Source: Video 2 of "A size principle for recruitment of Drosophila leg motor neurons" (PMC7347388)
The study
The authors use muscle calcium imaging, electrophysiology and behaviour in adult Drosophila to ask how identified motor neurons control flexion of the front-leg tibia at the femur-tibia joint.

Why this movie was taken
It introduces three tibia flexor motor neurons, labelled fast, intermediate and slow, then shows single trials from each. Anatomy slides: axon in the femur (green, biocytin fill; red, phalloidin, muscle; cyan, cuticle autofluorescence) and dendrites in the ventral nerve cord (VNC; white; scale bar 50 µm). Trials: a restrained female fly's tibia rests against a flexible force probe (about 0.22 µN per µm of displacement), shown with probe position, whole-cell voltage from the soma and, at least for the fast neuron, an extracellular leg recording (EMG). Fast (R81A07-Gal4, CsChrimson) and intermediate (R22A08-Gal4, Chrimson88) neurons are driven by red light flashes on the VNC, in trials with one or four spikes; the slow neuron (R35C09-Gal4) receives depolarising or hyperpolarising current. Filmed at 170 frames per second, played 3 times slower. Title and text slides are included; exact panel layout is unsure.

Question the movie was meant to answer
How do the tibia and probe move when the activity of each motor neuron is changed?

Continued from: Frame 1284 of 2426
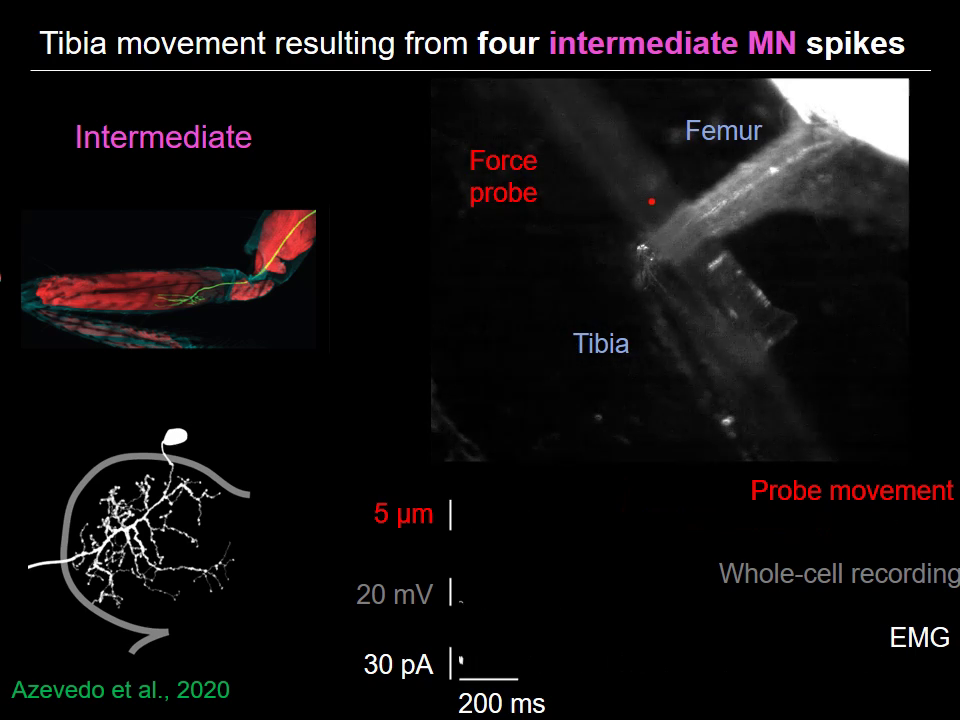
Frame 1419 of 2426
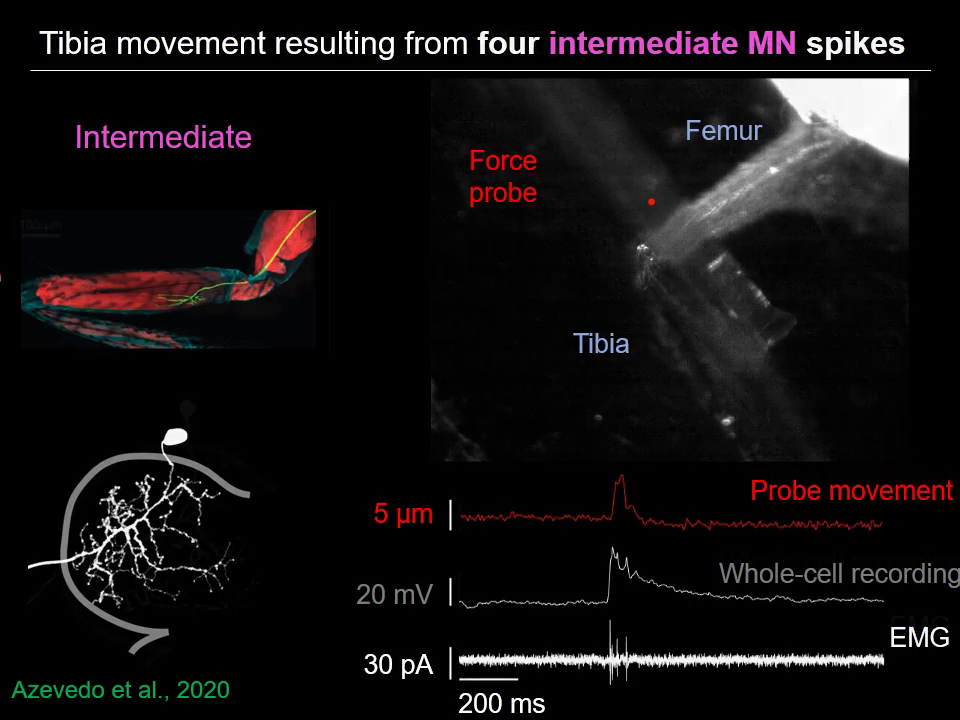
The intermediate neuron's four-spike response runs through again as an apparent replay, so the partial summation, about 7 µm (1.5 µN), gains no independent support. The probe does show each spike's contribution more clearly: it rises to a shoulder, peaks roughly 15 ms after the EMG transient that follows the opening pair, then leaves its low hump at a similar delay after the last. That matches the single-twitch delay, so the muscle probably relaxes substantially in the longest gap rather than holding a fused contraction.

Afterwards the probe settles about 1 µm below its steady earlier baseline and stays there to the end of the sweep, while the soma returns almost to rest. The abrupt start argues against slow drift. Reduced tone in other flexors or a reflex remains possible, but no distinct EMG units appear, and the tibia could simply have resettled against the probe.

The slide is starting to dissolve toward the next neuron.

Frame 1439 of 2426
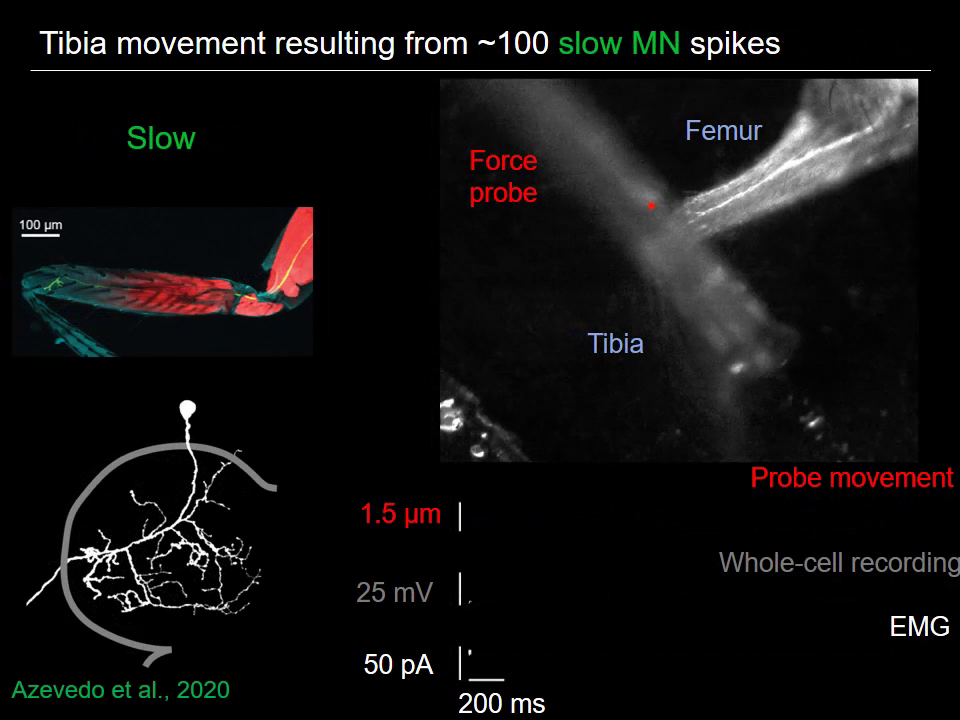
The slow neuron's leg is at rest before its trial. No flexion or probe movement has happened, and the traces hold only their first few milliseconds. The apparent change in the femur and tibia is one trial dissolving into another, probably from a different fly, since this neuron is targeted through R35C09-Gal4.

The command itself now differs: about 100 spikes, presumably driven by depolarising current at the soma, instead of one or four evoked by light. The compressed time bar leaves room for a sweep of about 2 s, so 100 spikes would average around 50 per second, and faster if confined to a shorter current step. At such rates individual twitches should blur into a smooth, gradual pull.

The probe bar is only 1.5 µm (about 0.33 µN), suggesting that even this train moves the tibia by micrometres. That would fit the small distal axon tuft contacting few fibres, and a role in fine or postural force. Slow motor neurons often fire tonically, so the baseline may already include some of their tension.

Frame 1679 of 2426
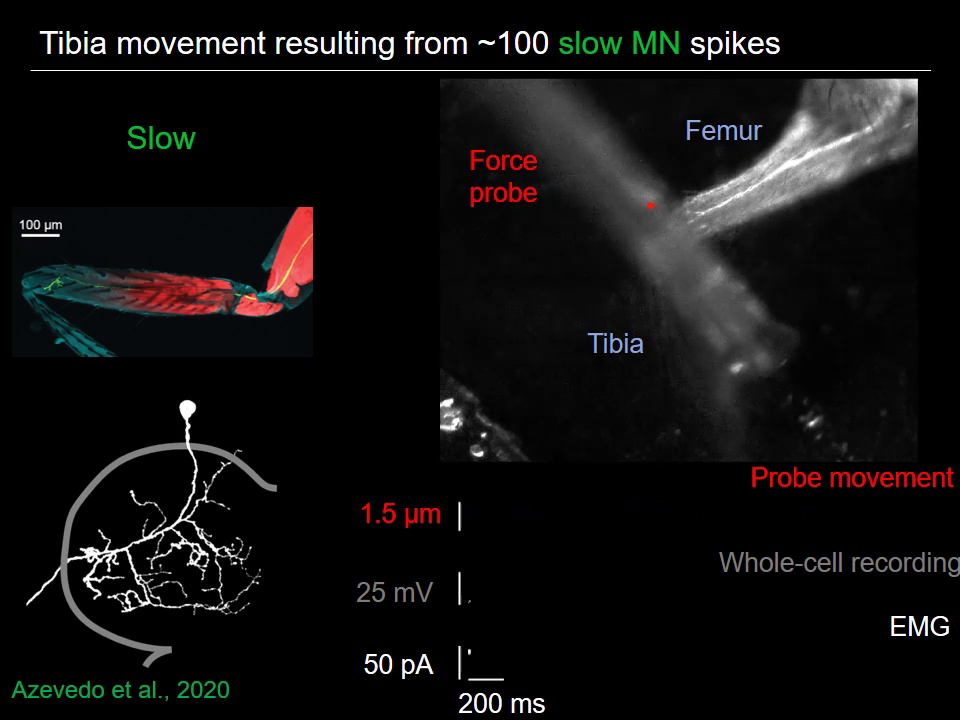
The slow neuron's spike train produces a tiny, gradual flexion that builds over hundreds of milliseconds, unlike the fast and intermediate twitches. Its soma steps up by roughly 37 mV for about 500 ms, presumably under injected current. If most of the ~100 spikes fall in this step, the neuron fires near 200 per second, well above the minimum I gave, though single spikes cannot be resolved here. The probe barely moves at first, starts creeping up after about 150-200 ms, and reaches only about 1 µm (0.2 µN), less than one intermediate spike produced.

Calcium probably accumulates slowly in a few small fibres near the distal axon tuft. Tension outlasts the step by about 150 ms before the probe drops, consistent with slow relaxation. The soma repolarises quickly with a slight undershoot. The EMG stays flat, probably because these fibres' currents are small or distant from the electrode.

The movement is only slightly larger than the probe's stepwise tracking jitter. The traces have now reset, apparently for a replay.

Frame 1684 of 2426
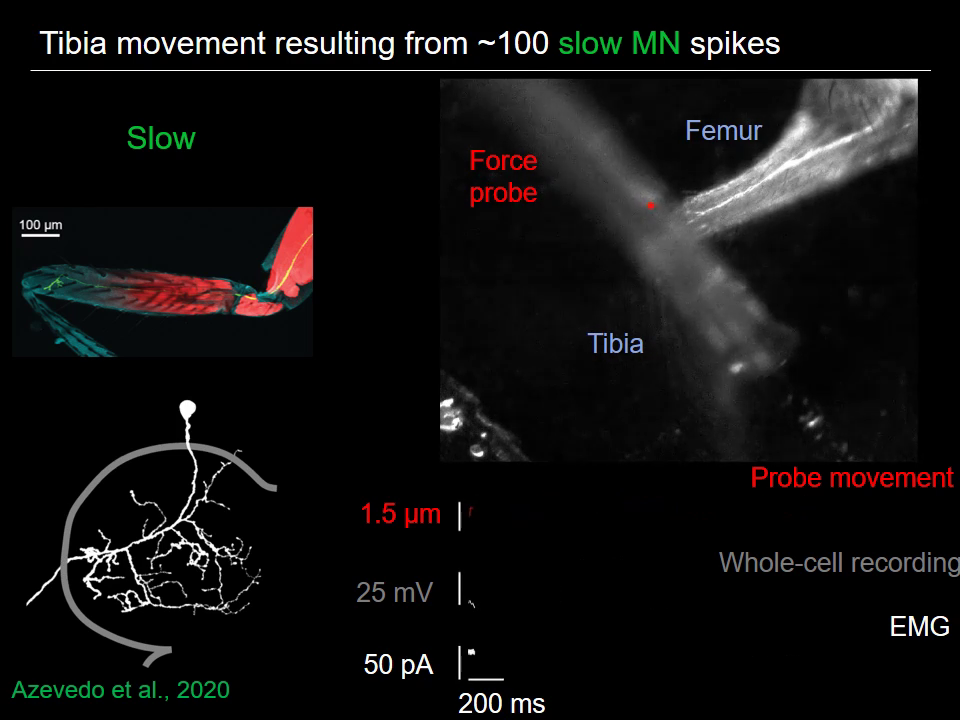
The slow neuron's leg is still at rest, in the quiet period before the current step. The tibia, femur and probe hold the same positions, and the sweep has covered only about 40 ms. The title and posture are unchanged, so this is most likely the same trial starting over and not a new test.

The soma voltage begins to dip by a few millivolts without any large step. The intermediate neuron's sweeps opened with the same brief dip, so it is probably a small test pulse of current rather than synaptic input. Slow motor neurons fire spontaneously at rest in other recordings, but so short a stretch cannot show whether this one does. If it is already firing, the ~1 µm response would be tension added to existing tone, not the muscle's full output.

The probe trace already flickers by roughly half a micrometre with no visible tibia movement. This supports the earlier caution that the slow neuron's pull lies close to the tracking limit. The EMG shows no clear unit.

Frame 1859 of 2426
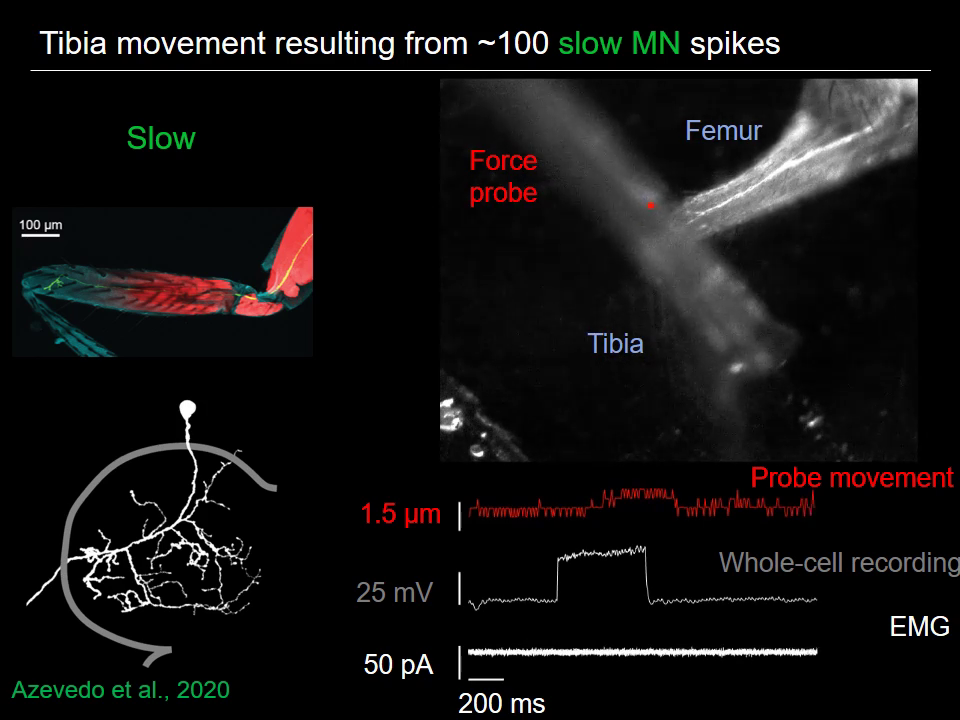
The slow neuron again turns sustained firing into a slow, faint pull. This appears to be the same trial replayed, down to the opening voltage dip, so it says nothing new about reliability. That dip lasts about 70 ms, like the one opening the intermediate neuron's sweeps, and is probably a test pulse. It reaches about 7 mV here against 3-4 mV there, which would fit a higher input resistance in this smaller cell if the current was the same. The baseline that follows carries a ripple of less than a millivolt, which could be attenuated resting spikes or noise.

The timing is clearer. The probe starts rising about 200 ms into the step and levels off near 1 µm (0.2 µN) by about 370 ms, while current is still on. It then holds until some 160 ms after the soma repolarises. Calcium entry and removal in the few fibres may have come into balance, although the coarse tracking could hide further creep. Holding its raised level for roughly 300 ms makes the movement more convincing than jitter. But the probe later wanders up by about 0.4 µm with no step, so spontaneous tone changes reach nearly half of this response.

During the step the soma drifts up several millivolts with growing ripple, perhaps attenuated spikes as potassium current inactivates. Averaged over ~100 spikes, peak force is about 0.002 µN each, though fused twitches need not add linearly.

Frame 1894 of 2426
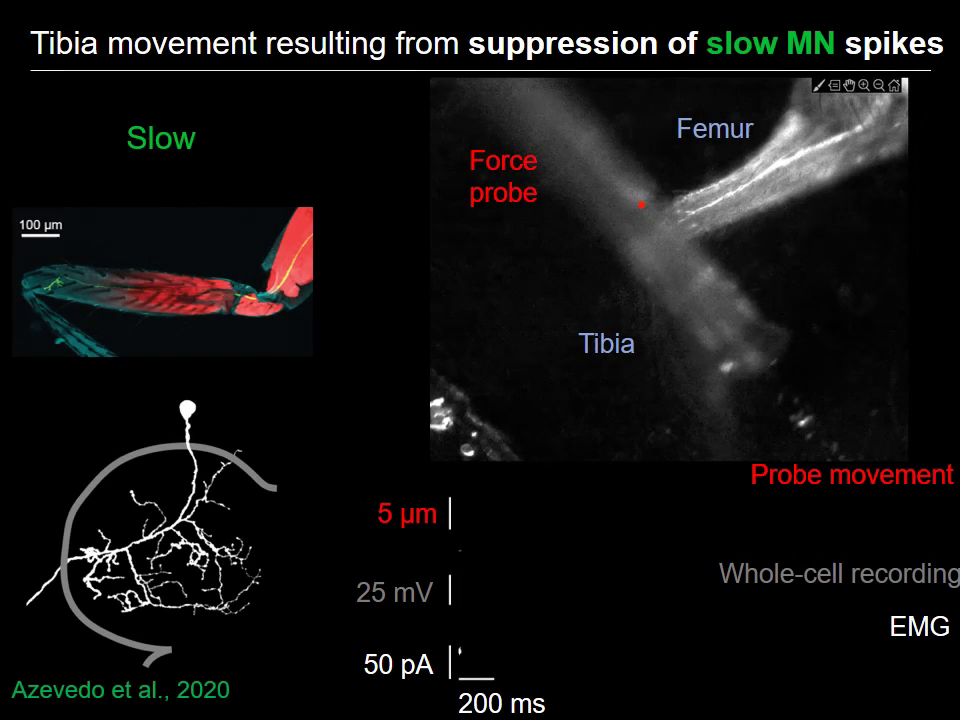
The slow neuron's leg is at rest before the reverse test, in which spikes are suppressed instead of added, presumably by hyperpolarising current at the soma. Nothing has moved yet, and the traces hold only their first few milliseconds. The femur's bright internal strands, the joint and the tibia match the previous trial apart from a small shift of the whole picture, so this is probably the same fly in the same posture.

Suppression only makes sense if the neuron already fires at rest, which the title implies and the earlier faint ripple allows. In stick insects, slow muscle fibres stay active in static postures while fast motor neurons are normally silent (PMC3823925). If this neuron's resting spikes maintain flexor tension, silencing them should let the fibres relax and the probe move in the extension direction, probably over 100 ms or more, as after the previous step.

The probe bar rises from 1.5 to 5 µm (about 1.1 µN), hinting that removing tone may move the tibia more than ~100 added spikes did, as if those fibres were already near their maximum force.

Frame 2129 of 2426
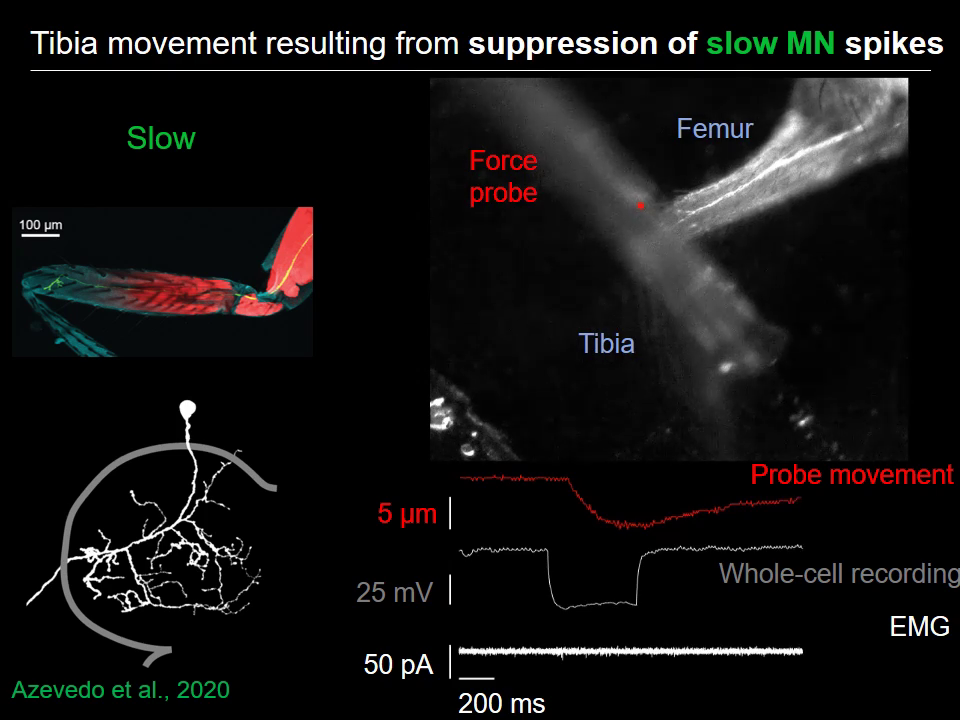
The slow neuron was holding the tibia flexed with resting activity, and silencing it lets the joint give way. Its soma drops about 50 mV for 500 ms, presumably under injected current, and the fine ripple before the step falls to about half. That ripple may be attenuated resting spikes, but it is hardly larger than the intermediate neuron's resting noise, so the extension itself is the stronger evidence of resting firing.

The probe stays put for roughly 110 ms, then moves about 7 µm (1.6 µN) opposite to flexion, levelling off some 400 ms into the step. The lag fits calcium removal and slow relaxation. Suppression thus changes force about sevenfold more than ~100 added spikes did, supporting fibres already near maximum tension at rest.

After the soma recovers and its ripple returns, force regains only about half its loss in 900 ms. Firing may resume more slowly, or muscle activation may need rebuilding. The EMG shows no clear flexor unit, only one tiny transient about 75 ms into the step, barely above noise, and it cannot exclude reflex contributions. A small depolarising sag during the step may reflect hyperpolarisation-activated current.

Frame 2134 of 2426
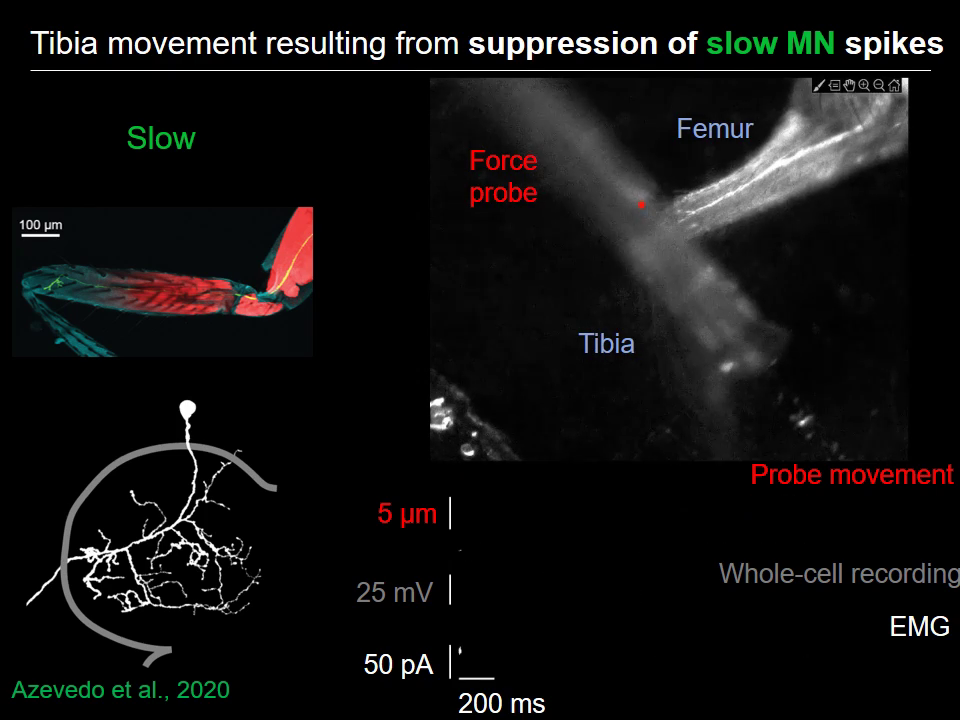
The slow neuron's leg is back at its resting, partly flexed starting point, and no suppression or extension has happened yet. The traces hold only their first few milliseconds, so this is most likely the same trial starting over. The tibia and probe therefore did not recover physiologically in this interval: when the completed sweep ended, the probe was still about 3.5 µm (0.8 µN) short of baseline, so full recovery of tone was never recorded.

That sweep also bears on why recovery lagged. Force began to return within roughly 80 ms of the soma's repolarisation, and the soma then sat level with, or a couple of millivolts above, its earlier resting voltage. This makes lingering hyperpolarisation an unlikely cause and leans toward slow rebuilding of muscle activation, although firing rate cannot be read reliably from the ripple.

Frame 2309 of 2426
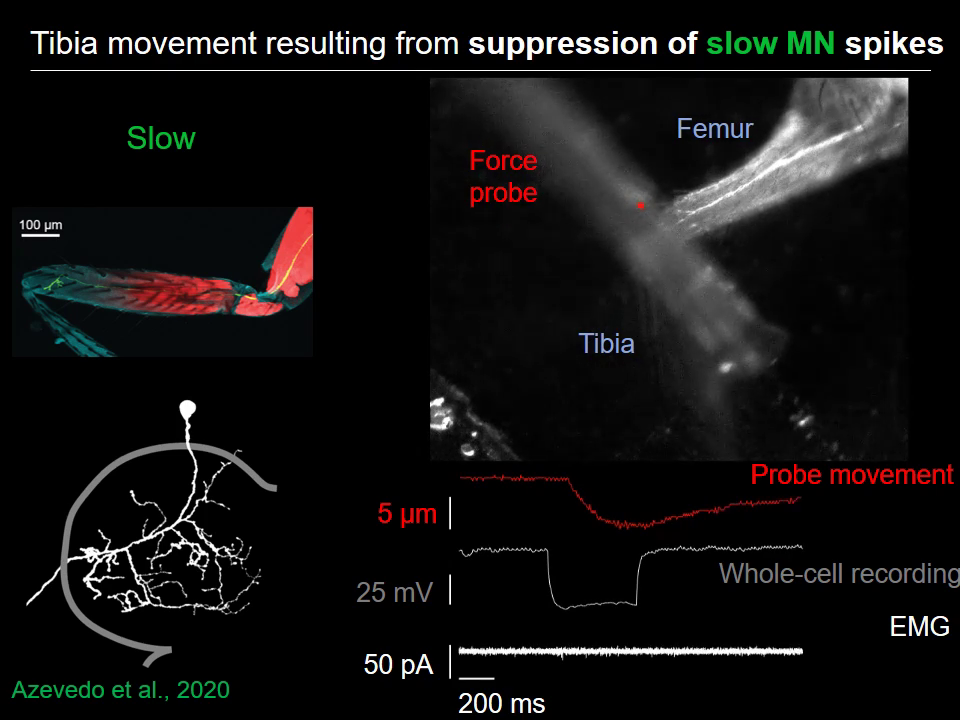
Silencing the slow neuron again lets flexor tension drain away and then rebuild much more slowly. This appears to be the same trial replayed, so it adds no evidence of reliability, but it shows the asymmetry well. Once the roughly 110 ms lag is over, half of the 7 µm drop (1.6 µN in all) takes only about 90 ms. After the soma repolarises and its ripple returns, regaining half takes around 700 ms. Recovery also decelerates: about 3 µm returns in the first 600 ms and under 1 µm in the last 300 ms, leaving the probe some 3.5 µm short.

Tone may therefore depend on recent firing history, with calcium or synaptic facilitation rebuilding over many spikes. A lower firing rate after the step is another possibility. The tone lost exceeds one intermediate-neuron twitch, which suits postural holding.

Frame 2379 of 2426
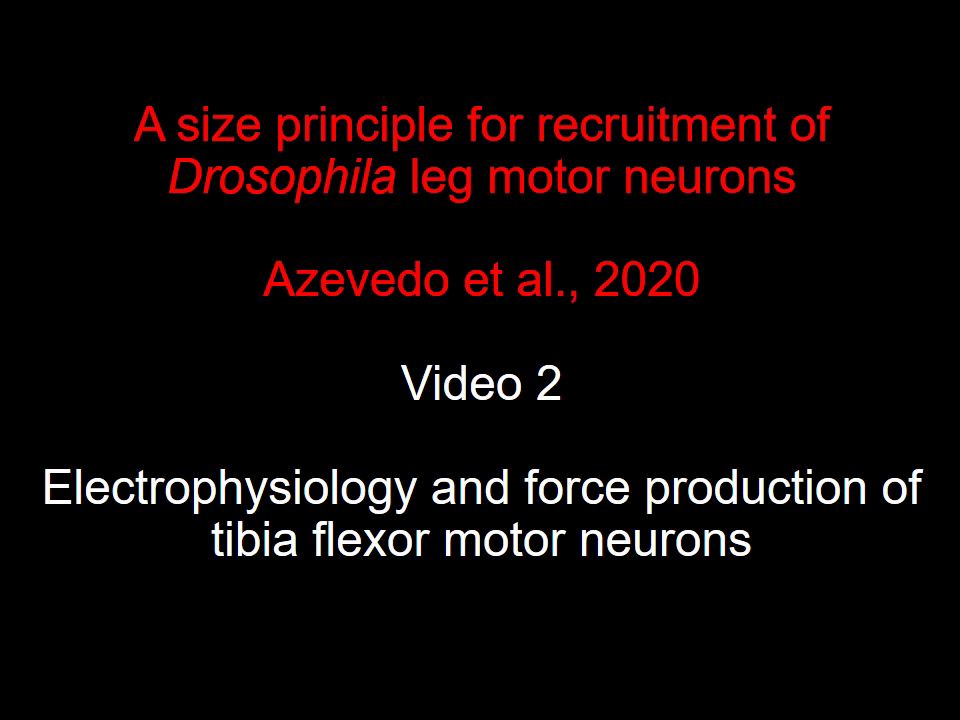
No leg, probe or voltage recording remains as the closing title takes over, so the slow neuron's full recovery of tone stays unrecorded.

The completed trials show one joint divided among motor units of very different strength. One fast-neuron spike gave about 11 µN, one intermediate spike about 1 µN, and ~100 slow-neuron spikes only about 0.2 µN, built gradually. Silencing the slow neuron released about 1.6 µN, so it is better seen as a holder of posture than as merely weak.

The title's size principle also concerns recruitment order. This movie supplies the gradient of cell size and force, but light or injected current drove each neuron directly, so their order under natural synaptic input was not tested. Single trials, probably from different flies and in different postures, also leave variability unknown.

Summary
Three motor neurons in the VNC share control of tibia flexion. From fast to slow, the soma gets smaller and the axon arbor in the femur sparser (frames 54-264). A fast-neuron spike was followed within milliseconds by a twitch of about 50 µm (11 µN) that peaked near 15 ms and ended by about 55 ms (frames 454-504). Four spikes 11-18 ms apart fused into nearly 100 µm (22 µN), almost all of it reached before the fourth spike, and the probe was back near baseline about 100 ms after the first (frames 504-709). An intermediate spike gave about 4.5 µm (1 µN) with similar timing, and four gave about 7 µm (frames 924-1419). In both neurons force followed spikes, not the lingering depolarisation. About 100 slow-neuron spikes began to raise force after some 200 ms, reaching only about 1 µm (0.2 µN), held until about 160 ms after the step (frames 1679-1859). Silencing the slow neuron let the tibia extend by about 7 µm (1.6 µN) after a 110 ms lag, with only about half recovering in 900 ms (frames 2129-2309). Probably calcium handling and the number and type of fibres set these speeds and forces.

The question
Added spikes flex the tibia and push the probe strongly and briefly for the fast neuron, about tenfold more weakly for the intermediate, and faintly and gradually for the slow. Suppressing the slow neuron moves the probe the opposite way. The movie answers this clearly for direction, approximate size and time course in these trials: the sweeps completed by frames 454 and 709 (fast), 924 and 1419 (intermediate), 1859 (slow, driven) and 2309 (slow, silenced). It answers only partly for reliability, because the repeats are replays of the same trial and neurons were probably compared across flies and postures. The slow neuron's 1 µm response lies near tracking jitter, and the probe later wanders by about 0.4 µm without stimulation. In the fast trials smaller EMG units also fire, so other motor neurons may add a little to the force.

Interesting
1. Silencing the slow neuron changed force about sevenfold more than ~100 added spikes did. Its fibres may already be near maximum tension at rest. Moderately sure of the asymmetry, less of the cause. Test: measure force across many firing rates, including trains started from silence, with muscle calcium imaging.

2. After silencing, tone fell by half in about 90 ms once it began to drop, but took around 700 ms to regain half, although the soma repolarised promptly. Synaptic facilitation or muscle activation may need rebuilding, or firing may resume slowly; fairly sure of the kinetics, unsure of the mechanism. Test: count spikes during recovery, vary the silent period and record junction potentials in the fibres.

3. After every light-evoked twitch the probe rested slightly on the extension side of baseline: about 2 µm after the fast neuron's, and about 1 µm after the intermediate's, for some 200-300 ms after one spike and for 800 ms after four. A resistance reflex may have reduced slow-neuron tone, or the tibia merely resettled; low confidence, because the probe can wander almost as far without a spike. Test: record the slow neuron during fast or intermediate spikes, with and without silencing leg proprioceptors.

